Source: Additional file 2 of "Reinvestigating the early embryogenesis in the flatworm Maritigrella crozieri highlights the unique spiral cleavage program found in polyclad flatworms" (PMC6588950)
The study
The authors film live embryos and make 3D reconstructions to describe the early cell divisions of this marine flatworm and compare them with the spiral cleavage of other animals. Cells are named by lineage: 4A-4D are the four small fourth quartet macromeres, formed at the vegetal pole; 4d1 is a daughter of the large micromere 4d.

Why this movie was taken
It follows nuclei at a later stage, during epiboly (gastrulation). One embryo, apparently with no experimental treatment beyond labelling, is imaged by light-sheet microscopy (OpenSPIM). The egg was injected with H2B-eGFP mRNA, so nuclei appear white on black; cell outlines are not labelled. Single greyscale panel. In the first frame a white arrow labels 4A-D and a red arrow marks another nucleus; in the matching figure the red arrow marks a descendant of 4d1 (the paper says probably 4d11). The printed clock, apparently hours:minutes of imaging, runs from 00:00 to 29:32 h. Scale bar 50 µm.

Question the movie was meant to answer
What do the arrowed nucleus and the 4A-D nuclei do during epiboly, and how do their positions relate over time?

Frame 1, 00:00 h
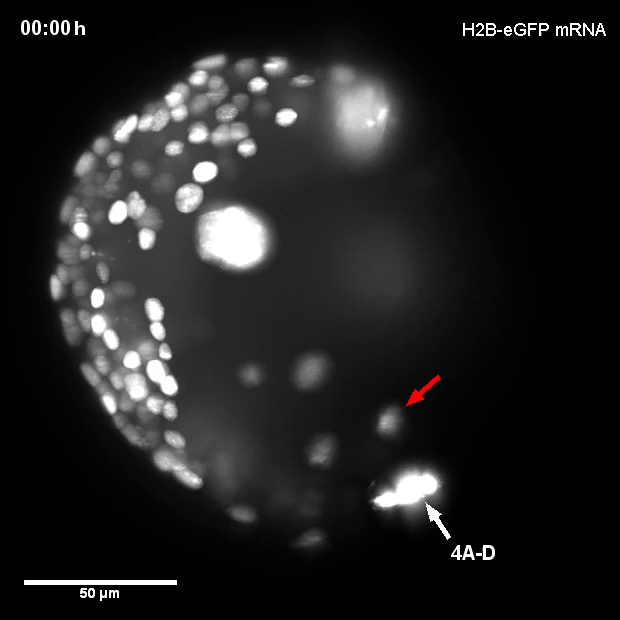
This *Maritigrella* embryo is in epiboly, when ectoderm descended from animal micromeres spreads as a sheet over large, yolk-rich cells toward the vegetal pole. H2B-eGFP joins chromatin, so it reports nuclear position, size and division, while cell borders must be inferred. The cap is already made of many small cells: dozens of nuclei, roughly 7-9 µm long, crowd one side and thin out toward a broad interior with few nuclei. That dark interior is probably unlabelled yolky cytoplasm. Two far larger nuclear signals, one over 20 µm wide, and a third broad, blurred glow deeper in the interior probably belong to the three big yolky cells 4a-4c, which in this species appear not to divide but to coalesce into the yolk (PMC2876153). Saturation and blur exaggerate their size.

At the vegetal pole, the tiny macromeres 4A-4D lie at the embryo's surface, so close together that their nuclei merge into one very bright cluster. Compact chromatin or retained label could explain this, but the saturated signal cannot be used to measure either. The 4d1 descendant lies about 20-25 µm away in projection, one of a few scattered, dimmer nuclei beyond the dense cap. In polyclads, 4d is considered the source of all endoderm and much of the mesoderm; its more vegetal daughter, 4d1, is thought to give endoderm only (PMC3379954), whereas 4A-4D are generally thought to contribute no tissue. The movie tests whether this nucleus and the 4A-4D cluster stay put, divide or move relative to each other as the sheet closes.

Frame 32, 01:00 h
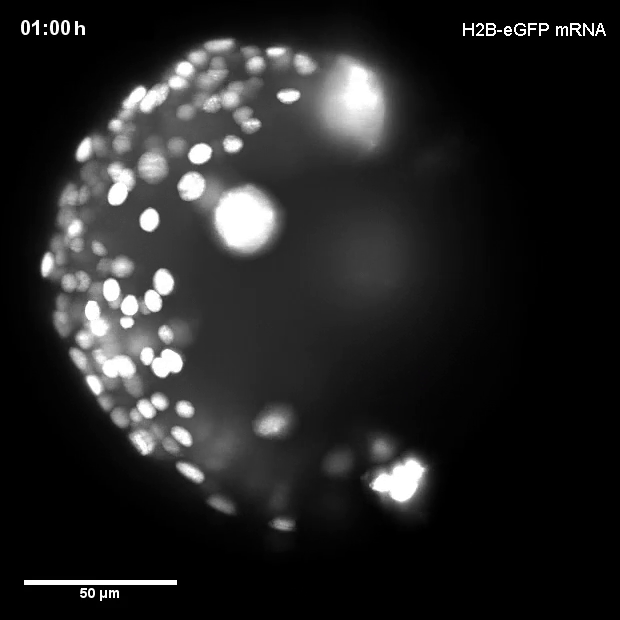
The 4d1 descendant closes in on 4A-4D: its projected separation from the cluster's centre falls from about 23 to roughly 13 µm. Most of the approach comes in the first 20 minutes, then it slows. Whole-embryo drift cannot account for it, because the distance between the two changes, although rotation or movement in depth could contribute. The cell may be migrating, or neighbouring cells may be carrying it; without membranes these cannot be separated. It shows no sign of dividing.

The 4A-4D nuclei stay together at the vegetal pole but rearrange from a row into a compact, lobed clump, suggesting that these cells shift against one another. Other sparse nuclei also move: one travels toward the cap margin, and another apparently joins the cap's edge, so the interior is not static.

The leading cap nuclei have not clearly gained on 4A-4D, so the 4d1 descendant's approach precedes any visible closure here. The large, presumed yolk-cell nucleus becomes rounder without dividing.

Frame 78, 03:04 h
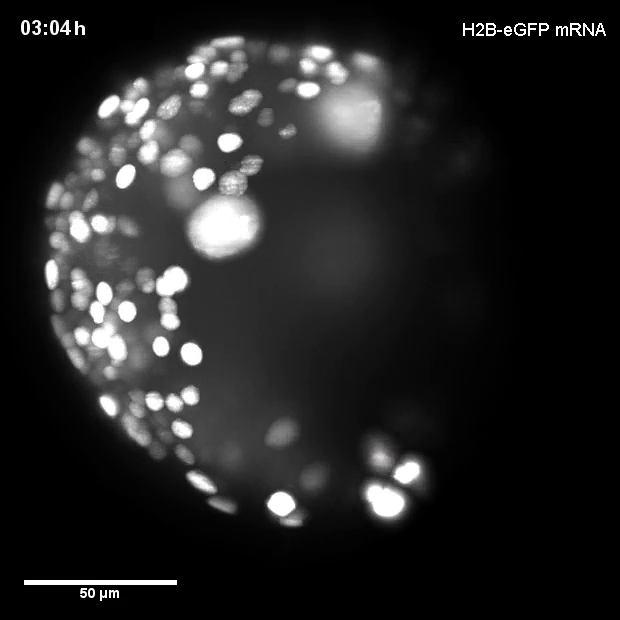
A sparse inner cell near the 4d1 descendant divides. Its elongated, irregular chromatin separates at 01:08 into two touching bodies, which move apart roughly along the animal-vegetal direction to about 20 µm by 01:16. The vegetal daughter, irregular at first, rounds and swells to about 9 µm beside the ectodermal edge, as expected when chromatin decondenses; its sister stays dimmer and further inside. The cell is unlabelled; another 4d descendant would fit, but this is a guess.

Epiboly advances unevenly: on the flank far from 4A-4D, the leading cap nuclei move roughly 20 µm past the large upper nucleus, while those on the vegetal side gain only a few micrometres. One bright nucleus inside the cap travels about 20 µm toward that far flank, mostly after 02:04, as the nearby large nucleus shifts the opposite way. This argues against simple in-plane rotation and suggests small cells sliding over yolk cells, although tilt could add to it.

The 4A-4D clump loosens into separate nuclei, then two groups, without clear division. The 4d1 descendant stays about 12-13 µm from their centre, so its approach has paused beside them.

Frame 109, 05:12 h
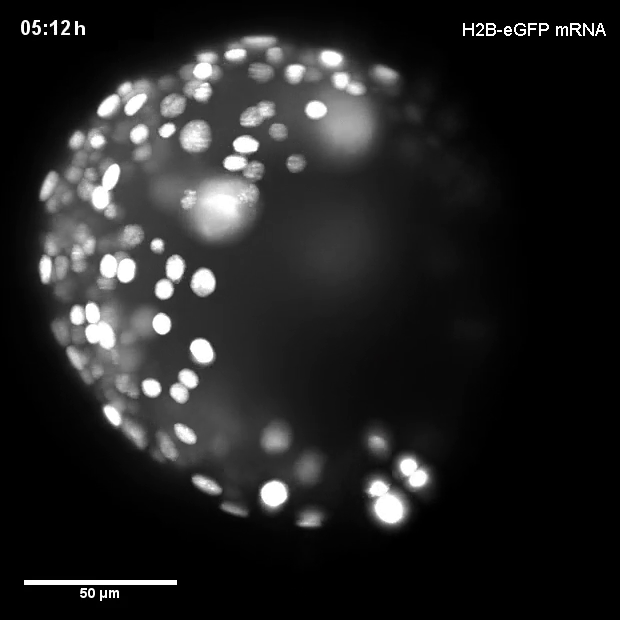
A cell behind the advancing front completes a mitosis. Its chromatin is broken into coarse clumps by about 04:00, gathers into a compact, plate-like body by 04:20, and separates at 04:24 into two bodies that are about 17 µm apart by 04:32. The cap therefore gains cells as it spreads.

At the vegetal pole, 4A-4D separate enough to be counted as four bright nuclei in two pairs, so these cells are shifting apart rather than dividing. The 4d1 descendant remains undivided beside them. Its projected distance from their centre rises slightly, from about 13 to 16 µm, partly because the cluster spreads, so its early approach has not continued.

The ectodermal sheet keeps advancing slowly. A flat nucleus at its vegetal edge moves about 6 µm toward 4A-4D, while the bright rounder nucleus beside it shifts about 4 µm the other way. Superficial cells are probably sliding over deeper ones that do not share the sheet's movement. The far flank gains roughly 8 µm.

Small cells above the large yolk-cell nucleus also rearrange: two bright nuclei close from about 15 to 7 µm, and a textured one comes to overlap the large nucleus. A small oval nucleus at its other edge turns clumpy only in the last minutes, perhaps condensing, perhaps only seen against the glow; the large nucleus shows no clear division.

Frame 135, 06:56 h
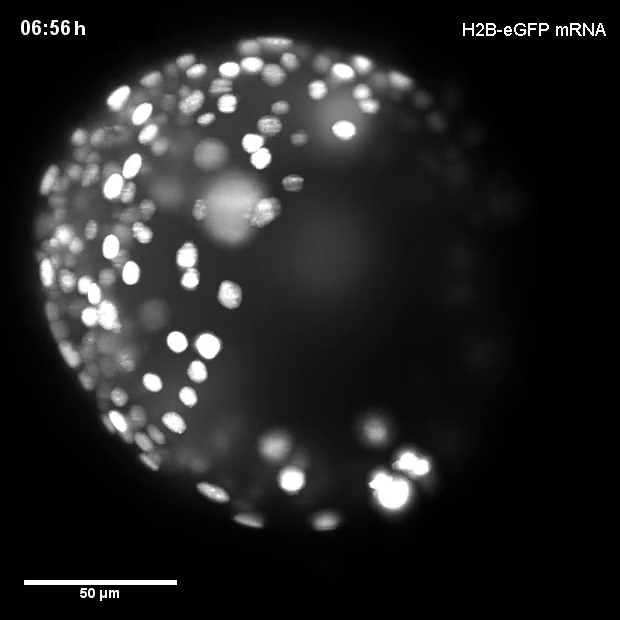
The ectodermal cap grows by division as well as by spreading. Just behind the front, one small cell's chromatin breaks into clumps by 05:24 and lines up in a compact bar at 05:44-05:48 that is probably a metaphase plate. By 05:52 two small bodies lie on either side of it, already about 13 µm apart. They reach about 20 µm, then settle about 14 µm apart, roughly parallel to the cap margin. The clumpy signal beside the large yolk-cell nucleus becomes an oval nucleus within minutes and no daughters appear, so its texture was probably not mitosis.

Several leading nuclei advance about 8-10 µm over the yolk, and a bright one crosses about 11 µm over the upper large nucleus, supporting small cells sliding over yolk cells.

Near the vegetal pole, flattened edge nuclei move about 5-6 µm toward 4A-4D, and the bright rounder nucleus now joins this direction. 4A-4D remain two pairs; the 4d1 descendant stays about 17 µm away and shifts with them. Its larger, softer outline may reflect defocus. Neither it nor 4A-4D clearly divides.

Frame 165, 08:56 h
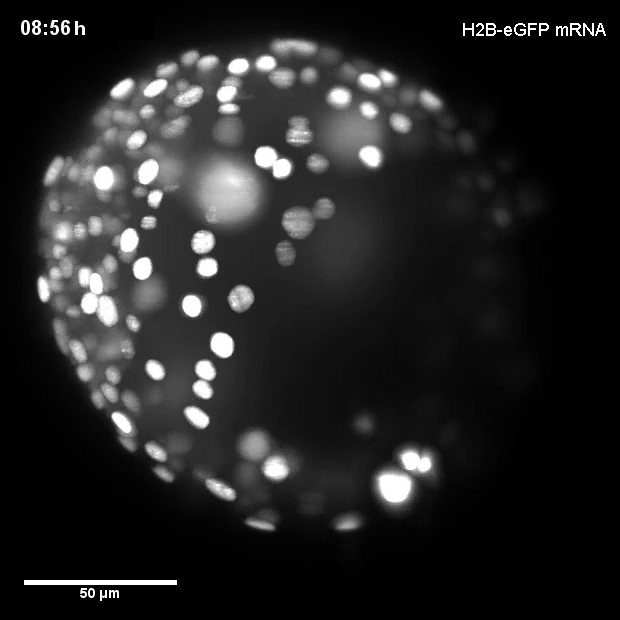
Near the vegetal pole, the embryo's layers now clearly part ways. The leading flattened nucleus of the ectodermal edge moves about 7 µm, closing its gap to the larger 4A-4D group from roughly 24 to 19 µm. Two rounder nuclei inside it retreat by 6-7 µm, so the bright one's earlier move with the edge did not last. Superficial sheet and deeper cells are probably sliding past each other.

The 4d1 descendant also withdraws, to about 22 µm from the 4A-4D centre, and fades without visible division, probably moving deeper or out of focus. 4A-4D barely shift and remain in two groups, though one pair is no longer resolved.

Over the yolk, leading nuclei advance about 11-13 µm, while the larger yolk-cell nucleus shifts about 6 µm the other way. Behind the front, one nucleus slips about 13 µm past its neighbour, so cells also change neighbours. The textured nucleus resolves into a large and a small one. Two overlapping cells separating is the likelier reading, because the signal is already two-lobed before it parts and no metaphase plate appears.

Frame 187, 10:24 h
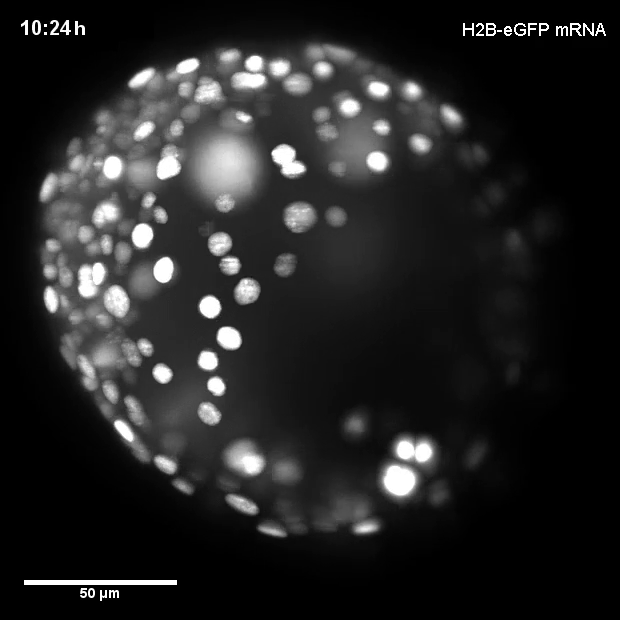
The ectodermal sheet closes rapidly from both sides. Superficial nuclei advance about 8-9 µm around the far flank and 4-8 µm along the vegetal flank; these motions converge, so simple in-plane rotation cannot explain them. Counting faint nuclei, the longest stretch of outline without surface cells roughly halves, from about 100 to 50 µm. From about 09:10 flat nuclei also appear on the pole's other side, one about 14 µm beyond 4A-4D, so the sheet probably now flanks them; movement into focus could add to this. The large yolk-cell nucleus shifts about 8 µm the other way, supporting a sheet sliding over yolk cells.

Over the yolk, the foremost nuclei slow to 2-4 µm while several behind gain 5-7 µm, so the front becomes more crowded. A clumpy signal beside the large yolk-cell nucleus is joined by a second by 10:08, then becomes a smooth, round nucleus with a fainter one nearby. A small cell has probably divided there.

At the vegetal pole, the edge nucleus moves about 6 µm, but 4A-4D shift 2-3 µm inward, so the gap stays near 18-19 µm. The bright inner nucleus retreats another 7 µm. The 4d1 descendant remains undivided, still about 22 µm from 4A-4D, so its withdrawal and fading have paused.

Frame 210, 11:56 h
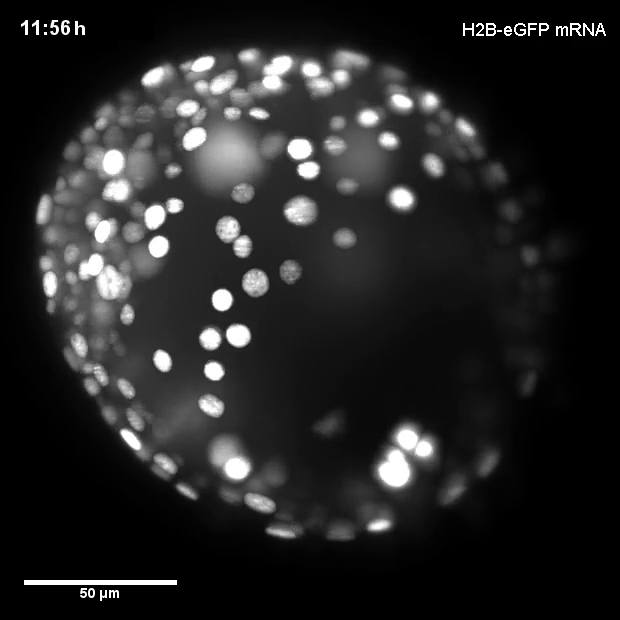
The ectodermal sheet keeps enclosing the yolk, now fastest across the upper large yolk-cell nucleus. One bright nucleus there travels about 14 µm and its far-flank neighbours gain 6-9 µm, while the yolk-cell nuclei shift far less. Lower in the front, nuclei bunch instead: one rises about 7 µm to sit beside its neighbour. Another bright nucleus slips about 13 µm toward the animal side around the other large nucleus, mostly after 11:12, so small cells do not all move with the front.

At the vegetal pole, 4A-4D move about 3-4 µm inward, still undivided. The edge nucleus follows, leaving the gap near 18 µm. Flat nuclei on the pole's other side sharpen and line the outline beyond 4A-4D, which now lie roughly 15 µm inside it. The sheet is probably covering them, although tilt could also shift them inward.

The 4d1 descendant withdraws again, to about 27 µm from 4A-4D, mostly by 10:40, so its pause was brief. It looks dimmer and elongated, perhaps from moving deeper or changing shape. The bright inner nucleus and its neighbour also retreat 5-6 µm, consistent with deeper cells moving against the sheet.

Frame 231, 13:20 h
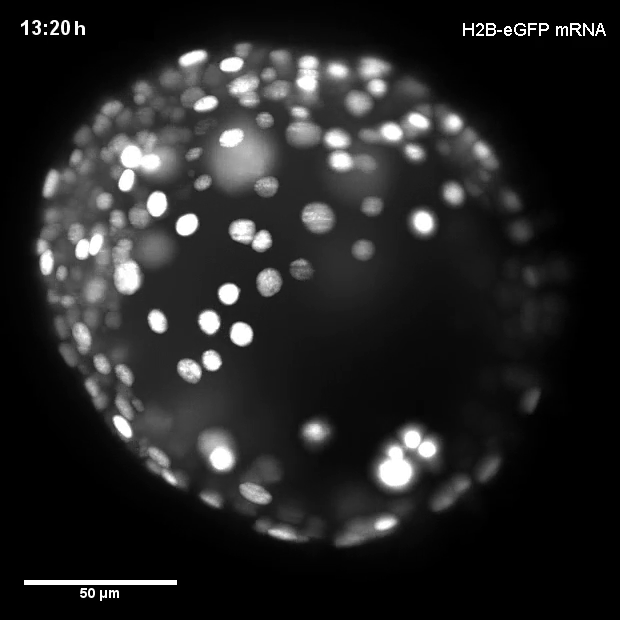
The embryo's surface cells now move mainly in one rotational sense around the vegetal pole, rather than converging as before. Nuclei on the far flank advance about 8-11 µm toward the vegetal side, but many on the opposite flank shift back toward the animal side by 4-5 µm, and two in the lower front by about 13 µm. Whole-embryo rotation probably contributes, so these shifts cannot all count as epiboly. Local sliding persists: one bright nucleus crosses about 12 µm over the upper large yolk-cell nucleus, which moves only about 4 µm, and two bright neighbours swivel past one another.

4A-4D hardly move and stay undivided, while the nearest edge nucleus creeps about 2-3 µm closer. The 4d1 descendant stays dim until about 13:04, then abruptly brightens, rounds and moves about 4 µm away, reaching roughly 31 µm from their centre. Chromatin condensing before division could explain this, but so could the nucleus returning to focus; no metaphase plate or daughters are visible yet.

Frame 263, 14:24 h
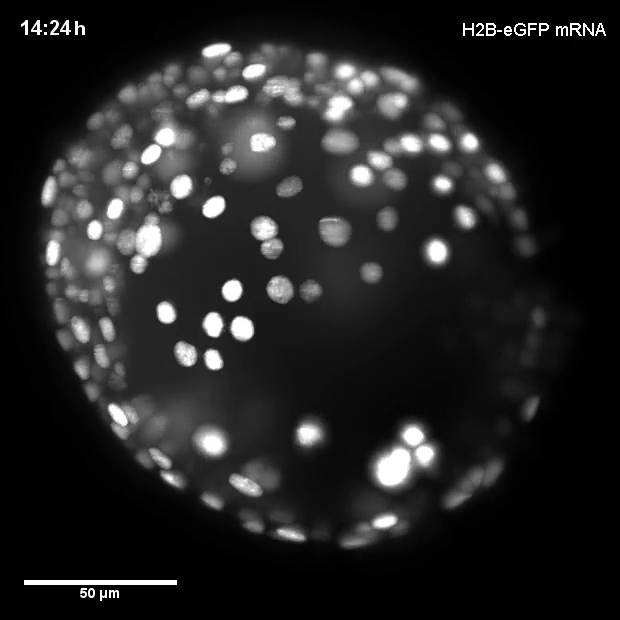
The shared rotational drift continues, but the embryo is not turning as a rigid ball. Far-flank nuclei move about 9-10 µm toward the vegetal side and the opposite flank shifts back about 4 µm, yet 4A-4D move only 1-2 µm and stay undivided. The nucleus that led the vegetal edge hardly moves, while flat nuclei now lie outside it along the outline. It therefore no longer marks the sheet's edge, and its distance from 4A-4D cannot measure closure.

Small cells still slide over yolk cells: the bright nucleus over the upper large one outpaces it, about 10 against 5 µm. Beside the other large nucleus, a bright cell slips about 14 µm toward the animal side, and a lobed signal resolves into one large and one small nucleus, probably overlapping cells separating. Nearby, one nucleus breaks into coarse, chromosome-like clumps from about 14:12, probably condensing for mitosis.

The red arrow returns at 14:04 on the tracked nucleus, supporting its identity as the 4d1 descendant. It drifts to about 33 µm from 4A-4D. Its earlier brightening now looks more like refocusing than mitotic condensation, since no daughters followed within an hour. The bright inner nucleus retreats another 6 µm.

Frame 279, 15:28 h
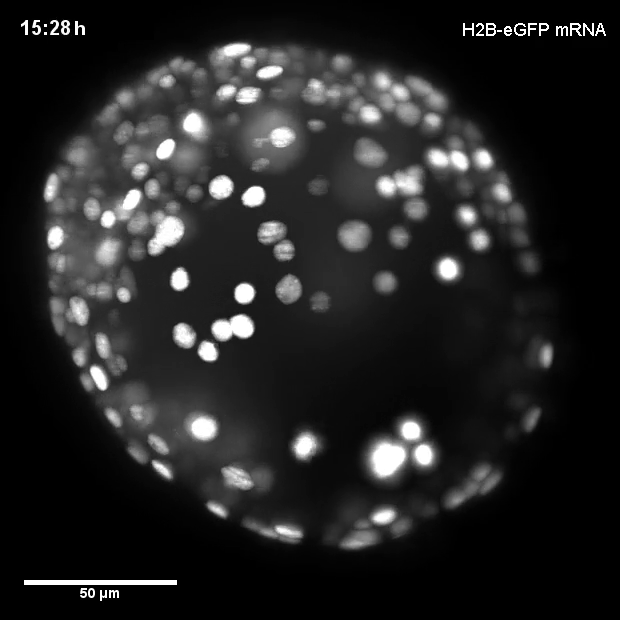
A small cell behind the front divides. Its clumped chromatin, visible since the last interval, separates at 14:36 into two bodies about 8 µm apart. One moves against a bright nucleus and dims as it swells; the other is soon hidden over the large textured nucleus, so the pair cannot be followed far.

The far-flank ectoderm keeps advancing. Bright nuclei there move about 7-13 µm vegetally, and a flattened surface nucleus farther ahead travels about 13 µm, closing on the next flat nucleus from about 30 to 21 µm. The opposite flank again shifts back, so rotation still contributes. At the pole, the former edge nucleus stays about 18-19 µm from the main 4A-4D group but now lies about 6 µm inside the flat nuclei of the outline and looks rounder. It may have slipped under the sheet, or tilt may show it more face-on.

Neighbouring cells continue to rearrange: two bright nuclei cross about 13 µm of yolk against roughly 6 µm for the upper large nucleus, although the bright one over that nucleus no longer outpaces it. In the lower front, two nuclei come into contact.

4A-4D shift only 2-4 µm and the 4d1 descendant about 4 µm, remaining roughly 32 µm apart. Its withdrawal has paused, without division.

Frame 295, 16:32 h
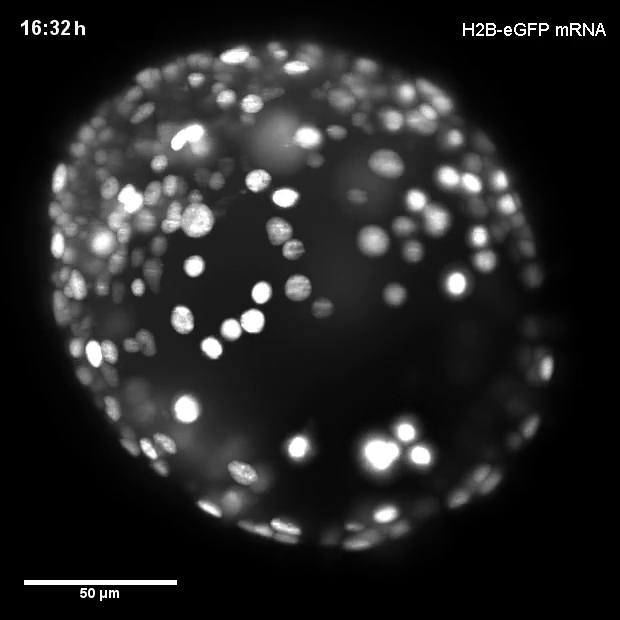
The ectodermal front is shearing internally. Over the upper large yolk-cell nucleus, a bright nucleus moves about 8 µm against its roughly 3 µm, so it outpaces the yolk cell again. Two bright nuclei beside it travel 10-12 µm, while several textured nuclei just below move only about 3 µm, which probably means cells in different layers slide past one another. Behind them, a large textured nucleus advances about 10 µm, and two bright nuclei on the animal side, previously about 12 µm apart, come into contact.

The far-flank surface cells slow to about 3-5 µm, and the opposite flank still slips back, by up to 8 µm. Surface nuclei now ring almost the whole outline, the largest bare stretch being only about 20 µm, so the sheet looks nearly closed in this view. The clumpy signal near the far flank separates early into a brighter and a paler nucleus; that mismatch favours overlapping cells over sisters.

The former edge nucleus barely moves, about 7 µm inside the flat nuclei. 4A-4D shift only 1-3 µm, and the 4d1 descendant moves about 2 µm, staying near 32 µm away. None divides. The bright inner nucleus retreats another 8 µm.

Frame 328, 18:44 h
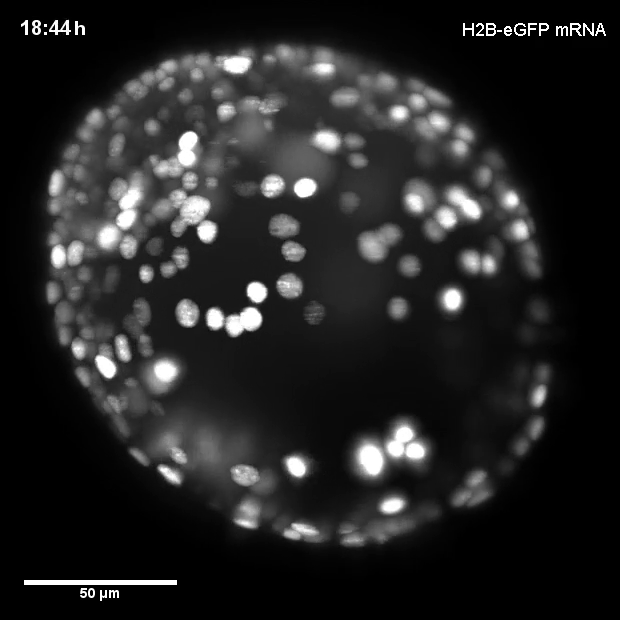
Epiboly converges again: flat ectodermal nuclei move toward the vegetal pole on both flanks, about 8-9 µm on the far side and up to 11-13 µm on the other. This argues against rotation as the main cause. On the far flank, the gap between two leading flat nuclei narrows. Beneath the vegetal flank, one textured nucleus barely moves and the bright inner nucleus retreats about 14 µm, strengthening the case for layers sliding past each other.

A cell behind the front divides: its nucleus breaks into clumps by 17:28, the chromatin spreads into a loose band by 17:48, parts at 17:52, and gives two compact bodies about 15 µm apart at 17:56. They then swell and dim, as daughter nuclei do.

The former edge nucleus shifts 3-4 µm inward and now lies about 8 µm inside the flat nuclei. Within 4A-4D, one cell leaves its partner from about 17:36 and joins the other pair, making a group of three plus one; this looks like rearrangement, not division. The 4d1 descendant moves about 6 µm outward but stays near 33 µm away, undivided.

Over the yolk, a large textured nucleus advances about 14 µm and overlaps a bright one, while a neighbour hardly moves.

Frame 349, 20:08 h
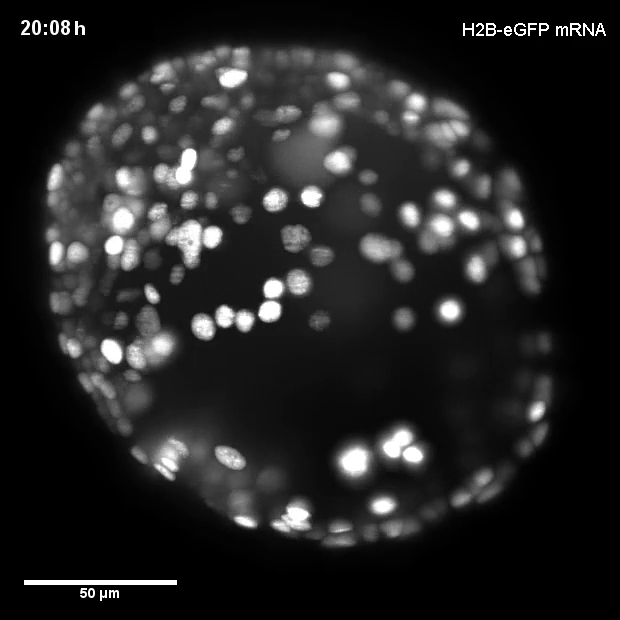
The 4d1 descendant leaves the deep interior and reaches the vegetal ectodermal rim. It moves about 15 µm outward, a large part of that between 19:12 and 19:28, and ends overlapping the flat rim nuclei. It has probably slipped beneath the sheet, but its depth is unknown and no arrow confirms its identity here. In polyclads the vegetal 4d daughter is thought to make endoderm (PMC3379954), so the move need not mean a mesodermal fate. It has not divided, and its distance from the 4A-4D centre rises only slightly, from about 33 to 36 µm.

Among 4A-4D, the solitary cell moves about 5 µm away from the other three, so their arrangement is still loosening. The far flank advances about 5 µm while the vegetal flank nearly stalls. The textured nucleus there, which barely moved before, now retreats about 7 µm along with the bright inner one. Some rotation has therefore probably returned.

Over the yolk, front nuclei gain 3-10 µm unequally, and the large textured nucleus merges optically with its neighbours. Behind them, one nucleus opens into a ring of chromosome-like clumps at about 19:28-19:44, then a compact body replaces it at 19:48 with another close by, probably a division.

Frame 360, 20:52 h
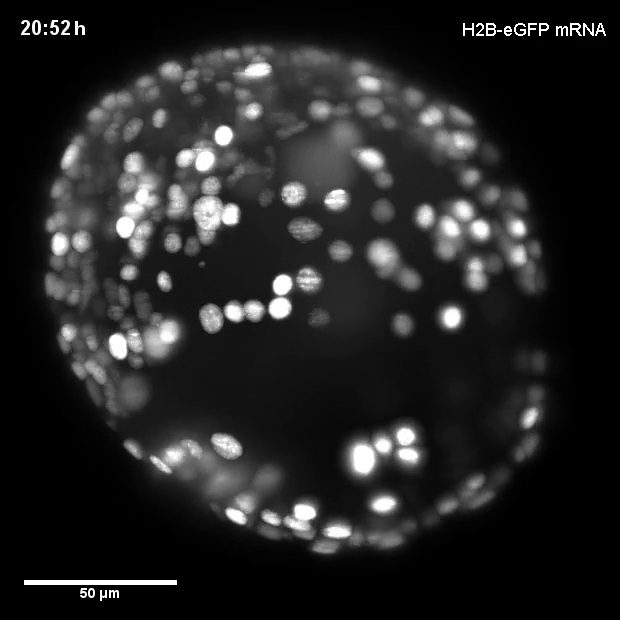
The embryo shears rather than turning rigidly: animal and far-flank nuclei move about 7-10 µm clockwise around the surface, while vegetal rim nuclei shift only 2-3 µm and 4A-4D's centre hardly moves. Rotation probably still contributes, so these shifts cannot all be credited to epiboly. The central chain over the yolk moves about 3-4 µm, but nuclei over the upper large yolk-cell nucleus advance 6-10 µm, so sliding continues. Behind them, two touching bright nuclei separate to about 10 µm, showing their contact was temporary; the large textured nucleus moves about 11 µm.

Among 4A-4D, the solitary cell's gap to its nearest partner shrinks from about 13 to 8 µm as both move together. This reverses the earlier loosening, so their spacing fluctuates without division. The probable 4d1 descendant stays at the rim, about 35 µm away and undivided, now more distinct just inside the flat nuclei. This fits a cell lying beneath ectoderm. Parallel bars across several nuclei are scan stripes, not anaphase chromosomes.

